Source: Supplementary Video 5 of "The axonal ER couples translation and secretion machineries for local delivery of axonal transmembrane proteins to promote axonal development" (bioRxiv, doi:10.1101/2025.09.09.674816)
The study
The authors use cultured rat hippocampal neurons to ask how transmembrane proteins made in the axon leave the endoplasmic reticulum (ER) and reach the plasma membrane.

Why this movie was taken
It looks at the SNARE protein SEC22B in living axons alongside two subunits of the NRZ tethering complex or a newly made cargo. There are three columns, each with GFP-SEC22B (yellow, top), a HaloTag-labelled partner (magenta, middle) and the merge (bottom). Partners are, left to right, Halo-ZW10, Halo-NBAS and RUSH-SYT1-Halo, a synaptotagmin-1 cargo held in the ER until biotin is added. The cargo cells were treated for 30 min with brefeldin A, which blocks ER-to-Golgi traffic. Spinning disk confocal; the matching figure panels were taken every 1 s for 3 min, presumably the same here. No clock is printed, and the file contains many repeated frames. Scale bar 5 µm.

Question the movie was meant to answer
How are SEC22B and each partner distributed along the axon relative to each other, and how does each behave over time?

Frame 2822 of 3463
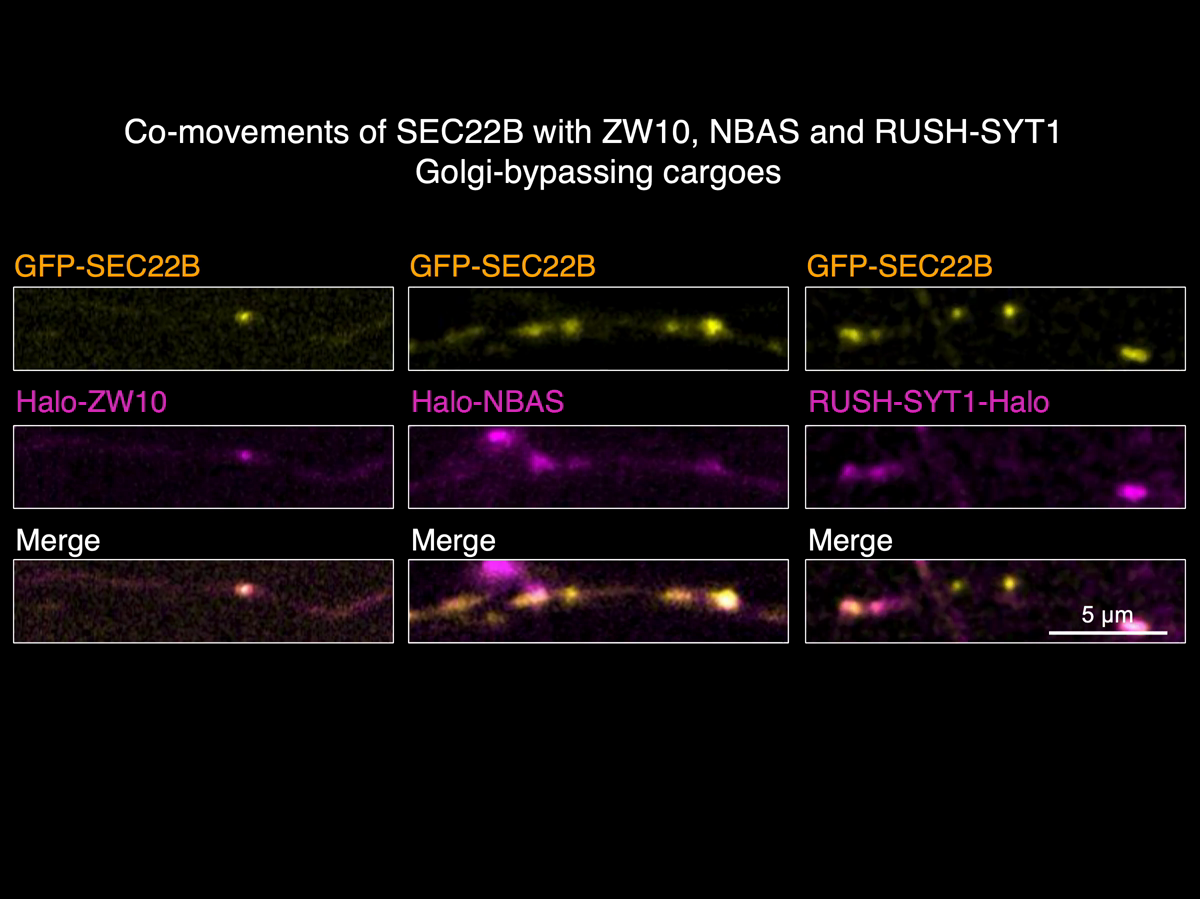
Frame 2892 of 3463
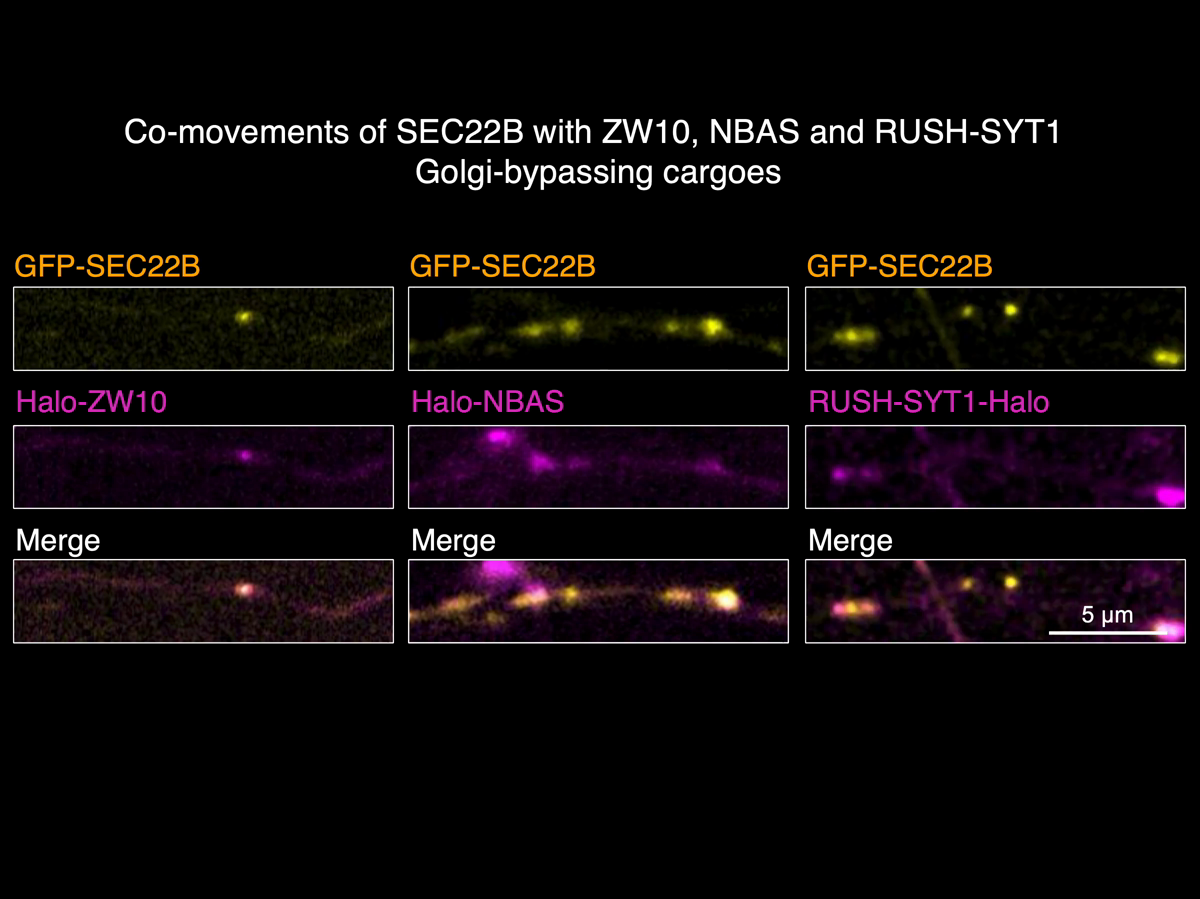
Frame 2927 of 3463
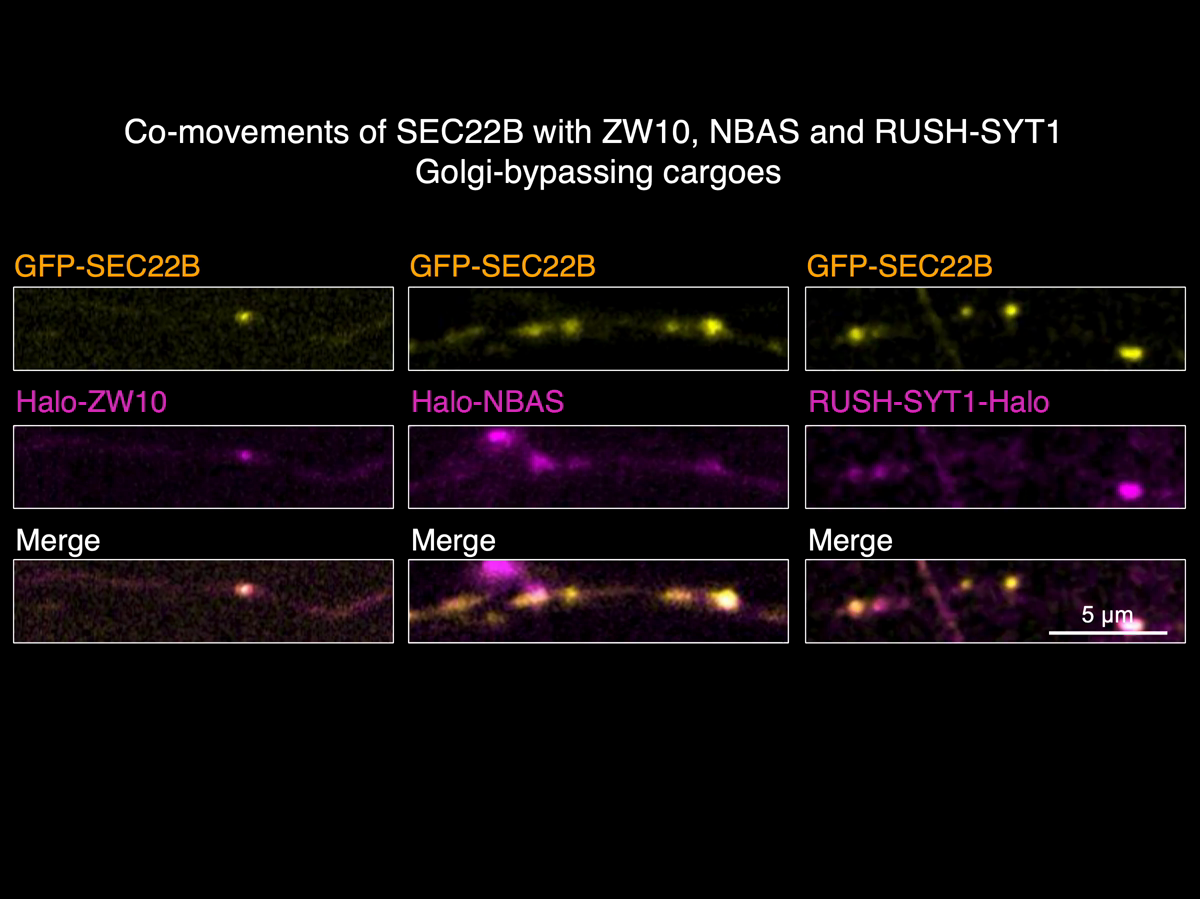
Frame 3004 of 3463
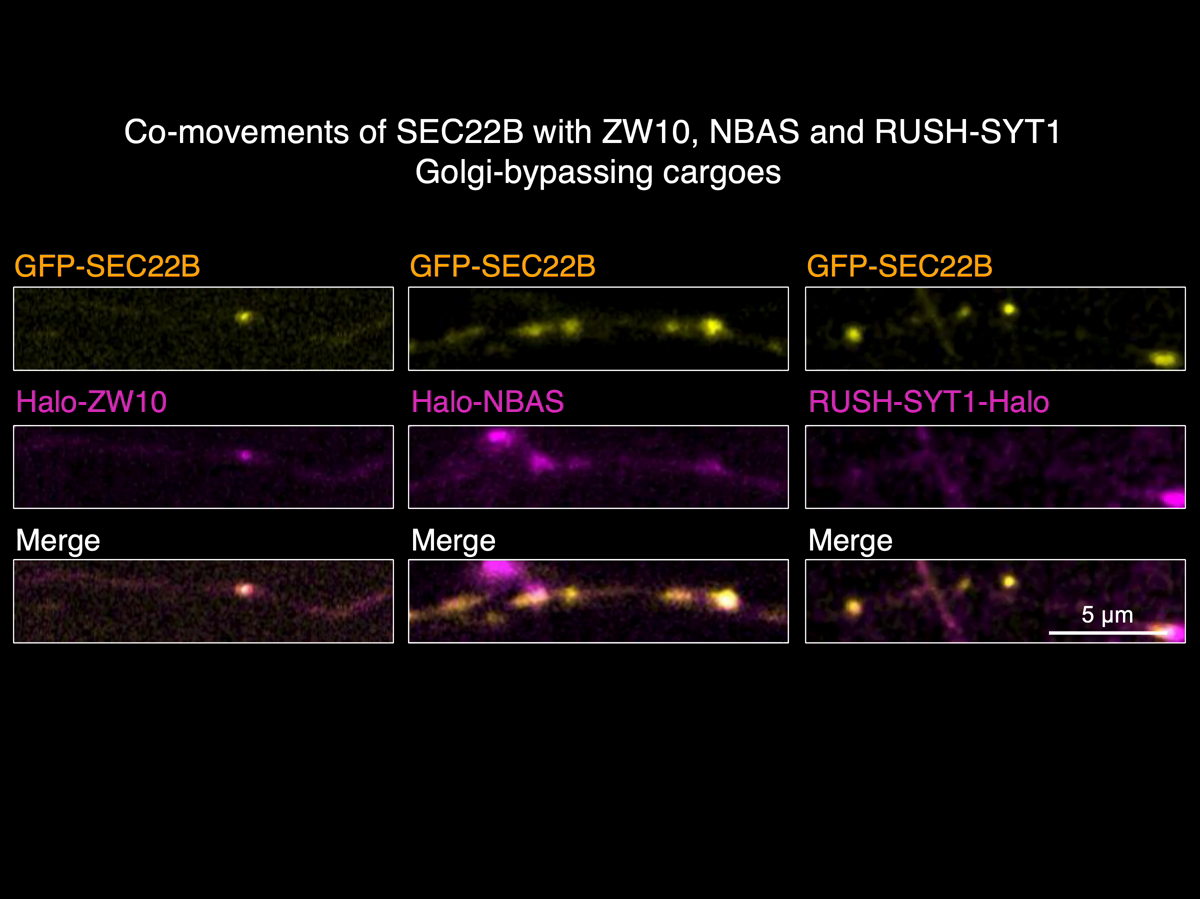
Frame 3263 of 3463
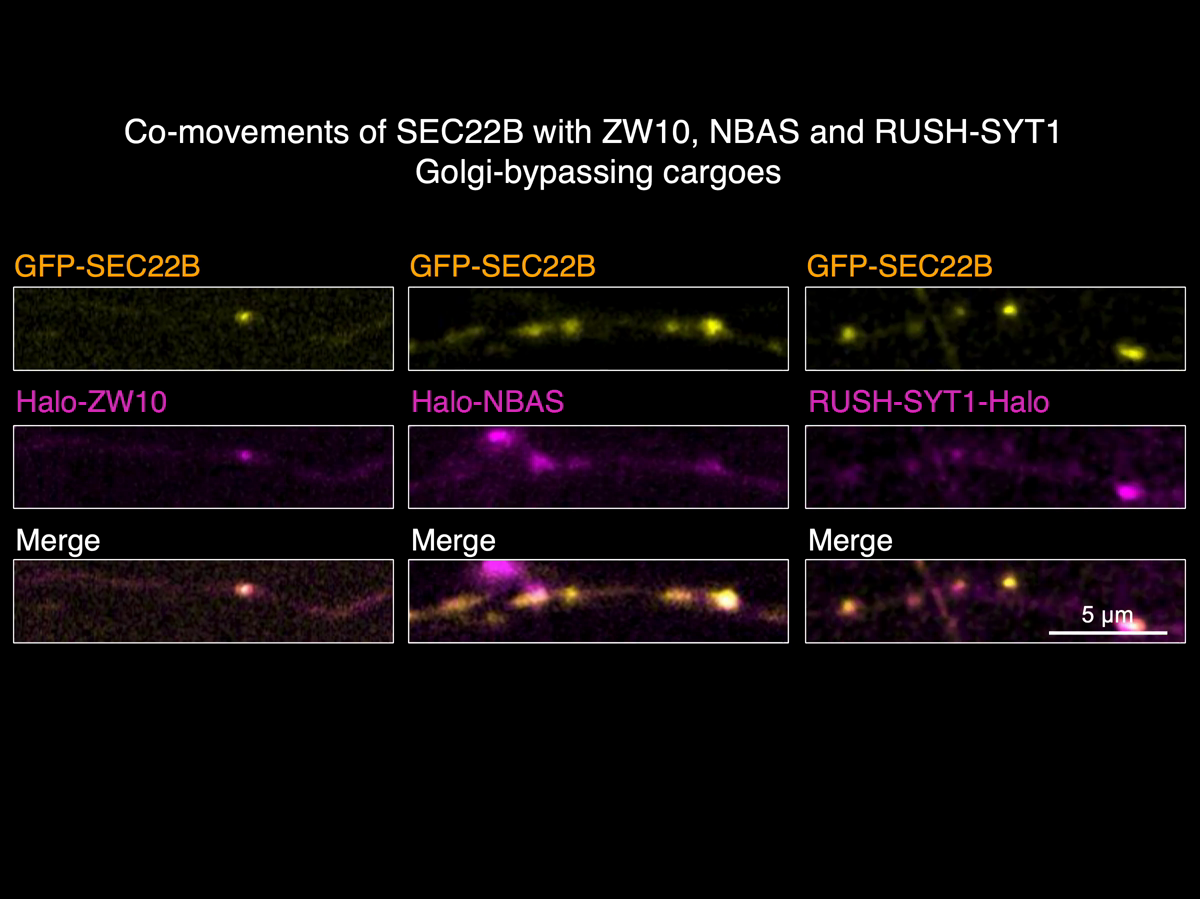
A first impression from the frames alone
SYT1-rich lobes leave both sides of a SEC22B body, which stays as a compact cargo-poor spot. Seen: the structure starts cargo-rich, resolves into two SYT1 lobes flanking the SEC22B peak (2822–2892), loses the outer lobe (2927) and then the inner one (3004). A stationary, compact SEC22B spot with weak SYT1 remains, and the departing membranes carry only a little SEC22B. Inference: cargo may be sorted from most SEC22B as carriers form, which would be direct export from an SEC22B-rich station with the Golgi route blocked. The background predicts co-movement, not this separation.

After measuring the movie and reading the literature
Two cargo carriers leave a cargo-poor SEC22B spot
In one event in one drug-treated axon, two membrane carriers rich in newly made synaptotagmin-1 leave a shared spot in opposite directions, taking about half of its SEC22B, while the spot left behind shows no net loss of cargo across the separation, which looks more like neighbours parting than a station exporting cargo, although their earlier history cannot be resolved.

The tests that would settle this cannot be run: imaging from biotin addition, organelle markers, a no-biotin control, and a second event. There is 1 event in 1 axon, and 0 of 4 other movies pairs SEC22B with cargo.

What is seen: under brefeldin A, a composite of SEC22B and newly made SYT1 resolves by about 54 s into a SEC22B body flanked by two SYT1 peaks. The left carrier leaves the field at 89-90 s. The right one departs at 96-100 s, reverses, and shuttles within about 3 um until the end, so it is not lost. A compact SEC22B spot stays. A neighbouring SEC22B spot keeps constant brightness, and lobes on both sides exclude a channel shift.

Two parts of the first description fail. First, the departing membranes carry 52-54% of the SEC22B (47-60% across assumed spot sizes), with about five sixths of the SYT1. Second, the body shows no net loss of cargo across the departures: about 10k SYT1 at 85-89 s and 13-14.5k once settled. A body with two to four times more cargo would have been detected.

One measurement goes against a simple reading. Body SYT1 reads 19k just after the left carrier goes, then falls by about a quarter while the right one leaves. That may be trailing membrane, leakage between fitted spots, or a little late transfer. Before 54 s the parts overlap, and excess SYT1 at 36-50 s is not explained by fixed contents. Earlier sorting therefore remains possible.

I infer, at about 0.55, three neighbours: one cargo-poor SEC22B spot and two mobile carriers containing both proteins. The carriers' ratio (1.1-1.7) resembles 1 other carrier in this axon (1.3-1.5); the body's is 0.3-0.4. Cause, mechanism and organelle identity are untested.

The source paper shows this structure in Fig. 5c for 20 s as colocalization, and places SEC22B beside SEC23A in Fig. 3u,v. It reports partial overlap and short-range movement. I found neither the later separation nor contents per object. The nearest outside paper, PMC7390636, has RUSH cargo leaving a stationary COPII site, with cargo at the site falling on exit; here there is no net fall over the measurable interval. What is left as new is one detailed example.

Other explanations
1. Carriers forming from one SEC22B body, sorted mainly before ~54 s and detaching at 89-100 s. For: overlapping start; both leave within ~10 s; 3-5 fold ratio difference; the 19k to 14k fall in body SYT1 as the right lobe leaves; the source paper shows SEC22B beside an ER-exit-site marker in fixed-frame images (Fig. 3u,v). Against: no net cargo loss from the body between 85-89 s and the end; carriers take about half the SEC22B. About 0.3.
2. An ER varicosity or tubule network rearranging and pulling bulges apart. For: short-range reversals; the right-hand carrier also moves around 83-90 and 103 s. Against: no ER marker. About 0.1.
3. Focus change, bleaching, saturation or misregistration as the main cause. Against: stable spot, two-sided geometry. About 0.05.
Separate identity question, not decided by these data: the carriers could be ER-derived, endolysosomal, synaptic-vesicle-precursor or autophagic, with overexpressed SEC22B.

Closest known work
Source preprint (opened): same structure, colocalization and short-range movement. Left as new: one later separation and its per-object contents.
PMC7390636 (passages read), nearest outside paper: RUSH cargo leaves ER exit sites while COPII stays; Rab1 goes with cargo. Same: stationary machinery beside departing cargo, two-colour live imaging, 16 events from 9 cells for Rab1. Differs: cell lines, ER-to-Golgi, SEC22B not in the passages read; cargo at the site falls on exit, whereas here the body shows no net fall from 85-89 s to the end.
PMC5851698 (passages read): NRZ links TANGO1 to ERGIC membranes; no SYT1 or axon.
PMC9894587 (passages read): RUSH SYT1 carriers in neurons, including stationary and pausing/reversing ones; no SEC22B in the passages read.
PMC9295843 (abstract only): Sec22b and axonal autophagosome flux.

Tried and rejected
A free two-Gaussian SEC22B fit suggested the body fell from ~60k to ~33k; the left carrier was merged with the body. Three-object fits after 89 s split the body when the left lobe is absent, so 90-95 s values from a check were replaced by two-object fits. My first claim that the body is unchanged was too strong: a check shows a transient rise and fall, so it is now 'no net loss'. Box-sum mass balance was affected by background. Fixed-content fits cannot decide 0-54 s. Searches (23-26, 30-32; titles and abstracts only) found no paper on SEC22B separating from cargo in axons.

